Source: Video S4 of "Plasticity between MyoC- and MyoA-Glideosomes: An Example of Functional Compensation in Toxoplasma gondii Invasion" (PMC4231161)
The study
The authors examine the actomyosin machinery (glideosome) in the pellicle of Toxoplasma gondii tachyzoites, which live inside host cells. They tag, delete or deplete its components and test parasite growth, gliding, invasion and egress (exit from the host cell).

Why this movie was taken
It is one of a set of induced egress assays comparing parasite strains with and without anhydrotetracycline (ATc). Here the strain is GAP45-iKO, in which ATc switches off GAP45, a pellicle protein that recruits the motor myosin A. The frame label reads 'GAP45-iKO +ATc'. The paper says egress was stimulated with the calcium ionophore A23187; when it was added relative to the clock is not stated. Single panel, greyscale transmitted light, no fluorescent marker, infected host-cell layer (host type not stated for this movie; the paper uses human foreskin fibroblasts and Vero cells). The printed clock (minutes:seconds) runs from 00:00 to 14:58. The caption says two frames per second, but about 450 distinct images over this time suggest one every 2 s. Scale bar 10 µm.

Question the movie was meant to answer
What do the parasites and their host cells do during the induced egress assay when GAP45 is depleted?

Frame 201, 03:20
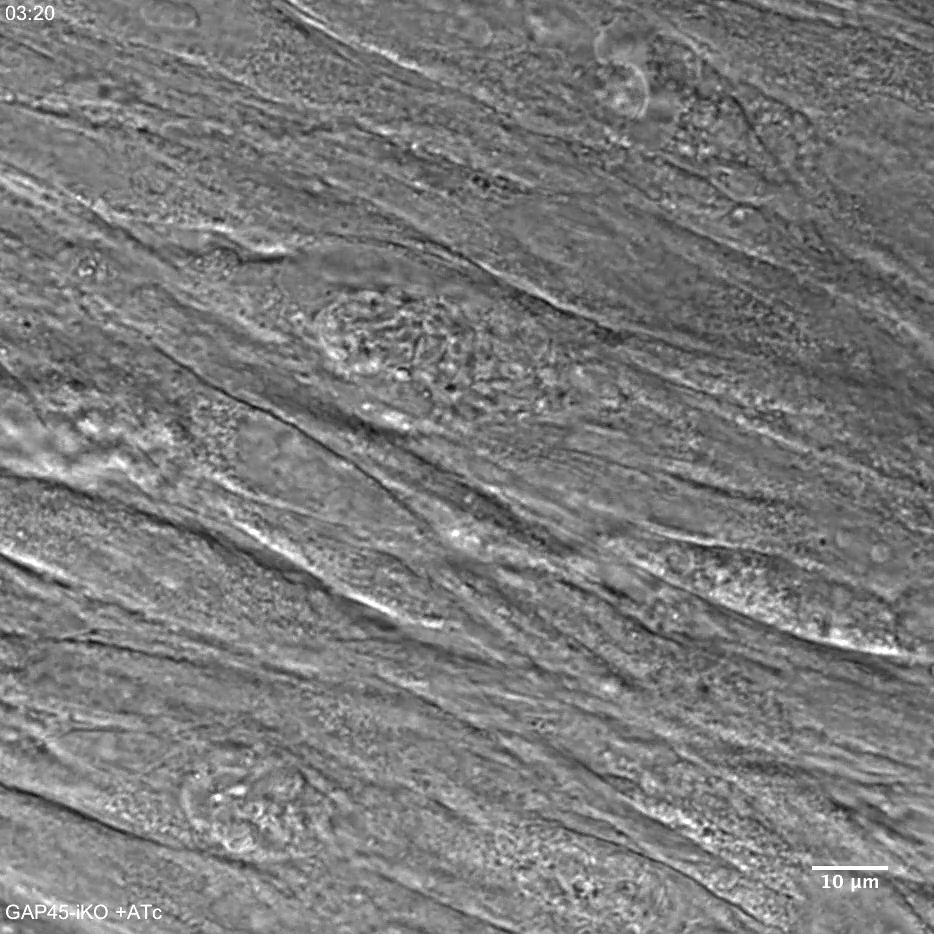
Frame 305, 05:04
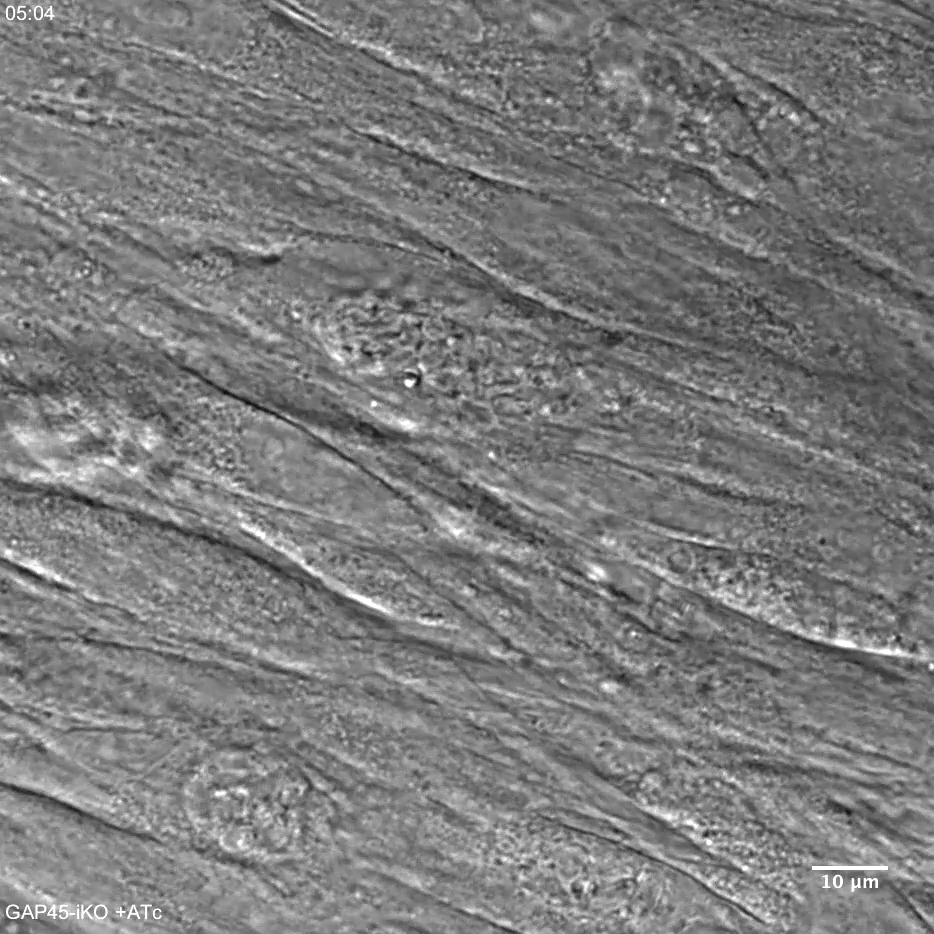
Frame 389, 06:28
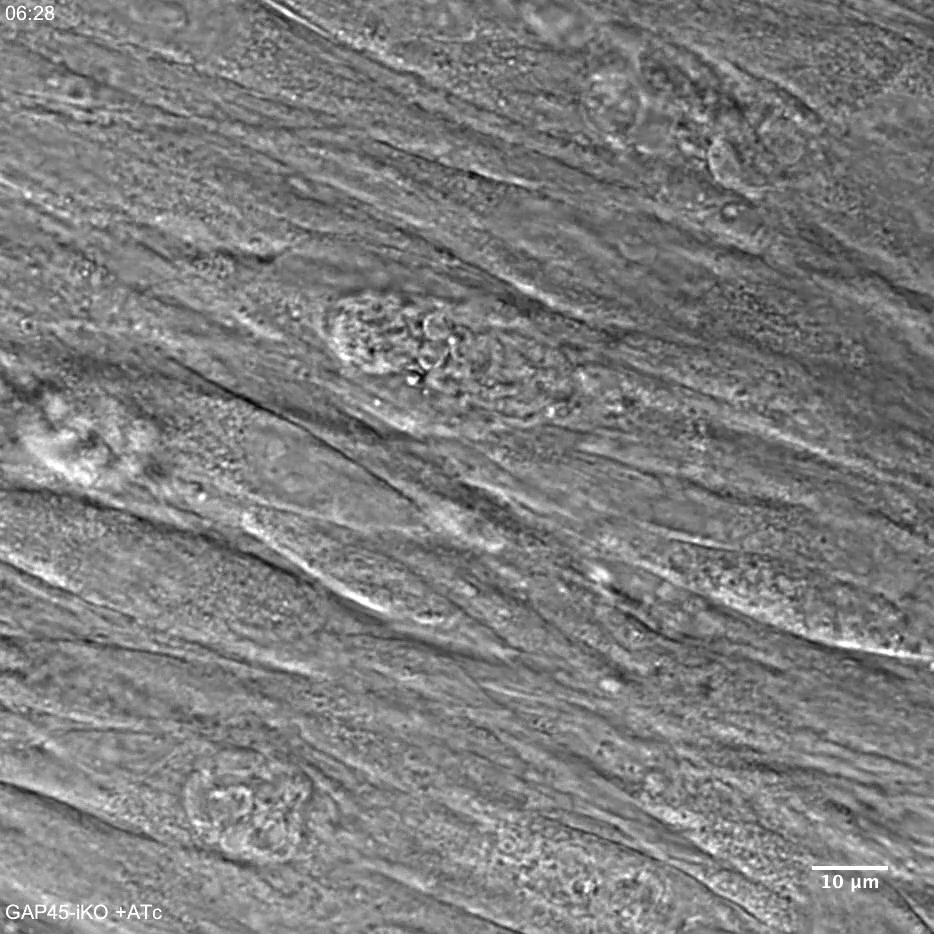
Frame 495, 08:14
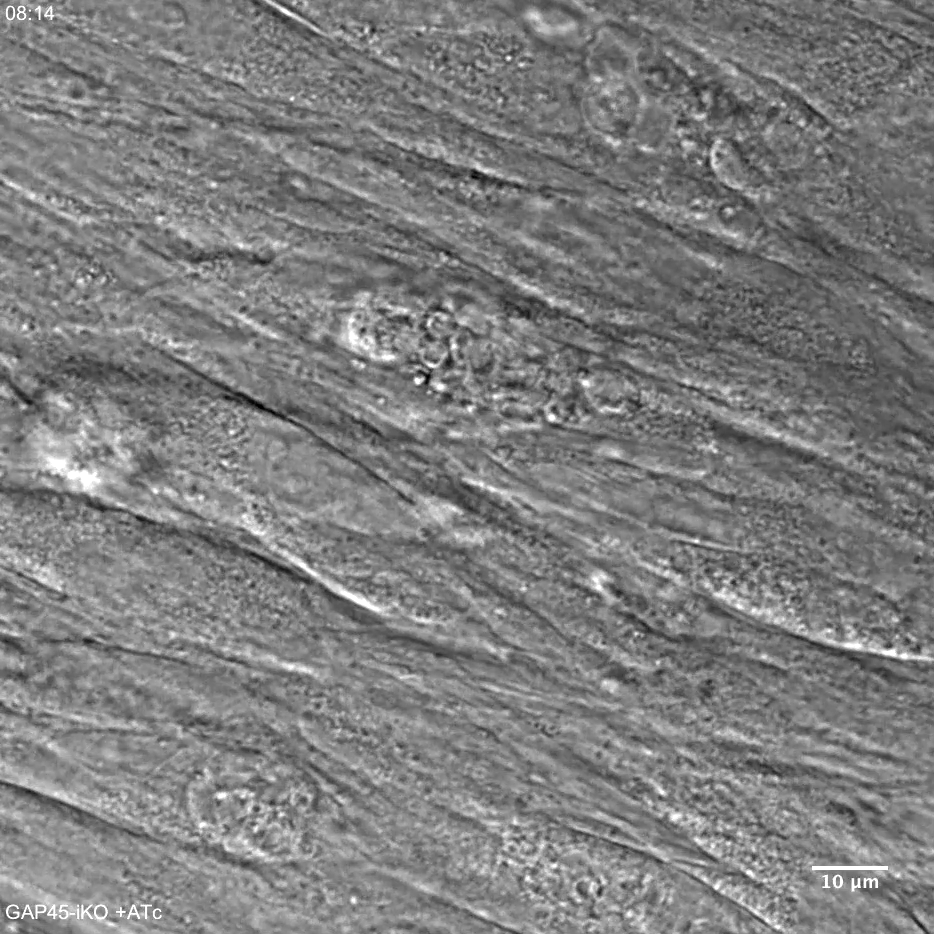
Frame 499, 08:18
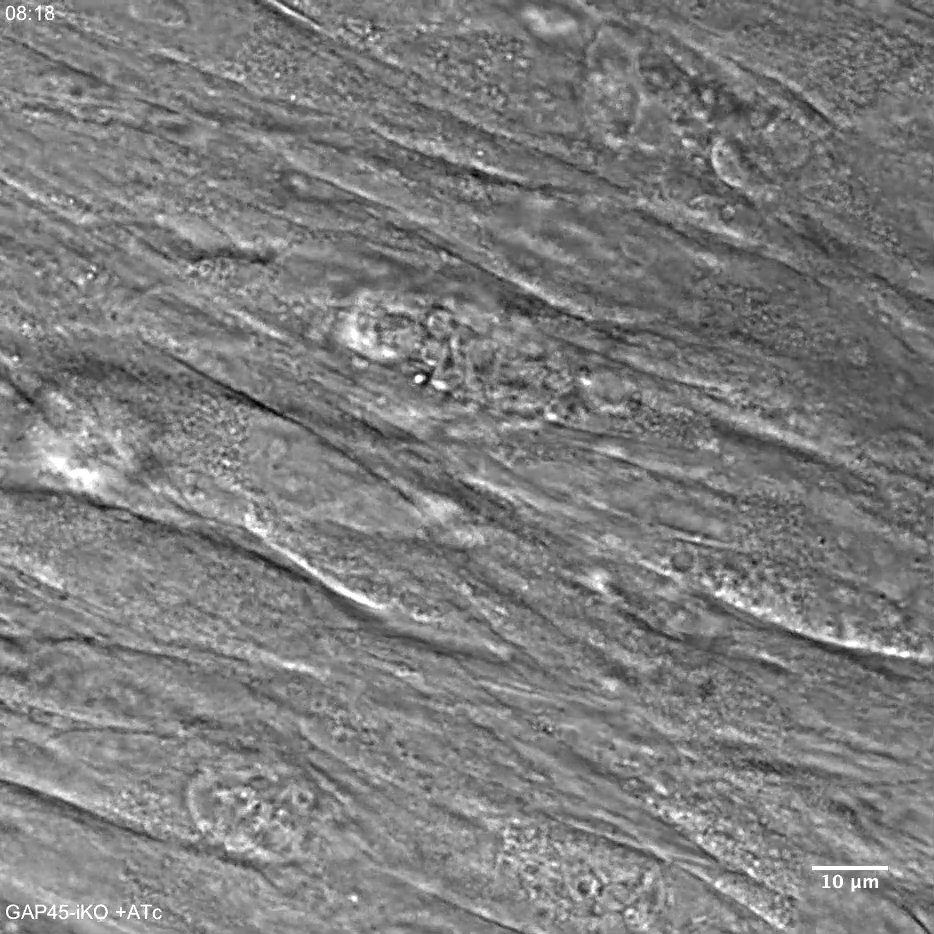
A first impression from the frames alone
Two host cells go through the same sequence of compaction and doming, minutes apart. Frames: the left-margin mass coarsens and brightens by about 02:08, draws into a compact body by 06:00, and is a smooth, dark-rimmed dome by about 11:00. The central mass starts a similar series later: grains sharpen from about 05:18, one end draws inward by 08:14, and a smooth dome forms by 08:44 to 09:36. Neighbouring fibroblasts stay spread. Inference: a shared stimulus acting on the two cells at different delays suggests a cell-autonomous threshold, such as vacuole leakage, parasite load or host calcium, rather than a uniform ionophore effect on every host cell. The background does not explain host doming without parasite dispersal. If it follows membrane damage, it would mark a late step of egress that survives GAP45 depletion.

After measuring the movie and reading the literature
Two infected patches change, but not alike
Two patches of infected cells change shape over about ten minutes after a calcium drug, probably at different times, but only one of the two shows parasites coming into view without leaving, so they do not share one proven sequence.

What cannot be tested comes first. S4 has no membrane dye, calcium sensor, z-stack or uninfected control, so leakage, host contraction and a cell-autonomous threshold are all inference.

Toxoplasma leaves a cell by perforating membranes and then crawling out. GAP45 anchors the crawling motor. In S4, with GAP45 depleted, 2 of 2 named patches change well beyond background: by 14 min their correlation with the 01:28 image is about 0 and 0.1, against 0.3-0.55 elsewhere.

They do not go through a demonstrably identical sequence. In 1 of 2, the central mass, ring- and crescent-edged bodies appear in place from about 05:00, and fine contrast in its right part rises 1.57-fold. The left patch, cut by the frame edge, shows no such bodies and its fine contrast falls to 0.91.

The delay is plausible but confounded. Local change peaks early in the left patch, at 4.2 min in a third cluster and at 8.2 min in the central left end. That favours the first reader. But the strongest left and central changes coincide with focus or stage steps (01:20-01:32, 08:16), coarse contrast starts rising together, and bright-area timing reverses the order. One 2-s step accounts for much of the central smoothing.

S6, also GAP45-depleted but lacking GAP80 too, is the clearest comparison. In 3 of 4 masses plump separate parasites emerge and stay put, with fine contrast up 1.28-2.00-fold against 1.11 in the fourth. Two of these are nearly simultaneous and overlap a burst in a bare area; the third is later. Together, 4 of 10 granular masses in the two depleted movies behave this way, so it is not a general response. With GAP45 present, parasites leave. A host cell drawing into a dome was seen in 0 of 5 other movies.

My reading for the central mass, about 60%: its contents loosen and rise through focus while motor-deficient parasites stay. The left patch I leave undecided. That vacuole breakdown can survive motor failure was already stated in PMC3514314; what remains is a marker-free case.

The source paper says these parasites could not egress and gives endpoint counts: 7.3% against 88.9% (Figs 7F and 8C). It does not describe the shape changes in the passages read. The useful caution is narrow: a vacuole scored 'not egressed' may still have responded to the drug. Dye entry, a vacuole-lumen reporter and z-stacks with uninfected controls would decide it.

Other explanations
1) Calcium-driven host contraction (about 20% central, about 35% left). For: the left body compacts without visible parasites; fibre bundles shift. Against: 0 of 5 other movies show a host dome; bare areas change little. Neospora work shows A23187 calcium rises in uninfected cells too, faster in mature infection, so an infection-linked calcium delay is not excluded.
2) Focus change only (about 15% central, about 25% left). For: steps at 00:40, 01:20-01:32 and 08:16 coincide with the strongest changes. Against: bare excess at 08:16 is near zero while central left is 0.24, although thick structures are more focus-sensitive; new bodies at about 05:00 and the left bump at 7.4 min have no global step.
3) Host nucleus lifting (about 5% each). For: nuclei round up in S1 and S5. Against: no nucleolus seen; the central left end was striped.

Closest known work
Nearest opened: PMC3514314. It states that glideosome mutants unable to activate motility 'can break down the PVM during activation of egress', and shows DsRed leaving the vacuole about 1.5 min after A23187 in cytochalasin-treated wild type. Same: breakdown without dispersal. Left as new: only a descriptive, marker-free case in two GAP45-depleted movies (4 of 10 masses); its cited ref 48 could not be resolved, so this may already be it.
PMC3954763 (passages opened): MLC1 and MyoA/B/C knockouts blocked in A23187 egress. Same: motor loss blocks egress. Differs: endpoint counts.
PMC8986705 (opened): Neospora, calcium peak at 60 s in 42-h infected and about 500 s in uninfected or 24-h infected cells. Same: infection-dependent delay. Differs: calcium, not shape.
PMC6294395, PMC4223073: not opened, seen in search only, PLP1 and egress.

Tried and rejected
Low-pass contrast as onset clock: both start at the 01:24 step. Bright-area times: order flips. 30-s decorrelation with S6 as positive control: supports different times, but confounded by steps in S4 and a shared bare-area burst in S6. Fine-contrast rise as a sign of parasites emerging: detects 3 of 3 visible S6 cases and the central right part of S4, but not the left patch. First large run failed on memory. No duplicate frames; drift about 5 px, registered. By eye the S6 left mass starts at 03:40-05:20, earlier than its measured peak at 6.8 min. Host calcium threshold: untestable.

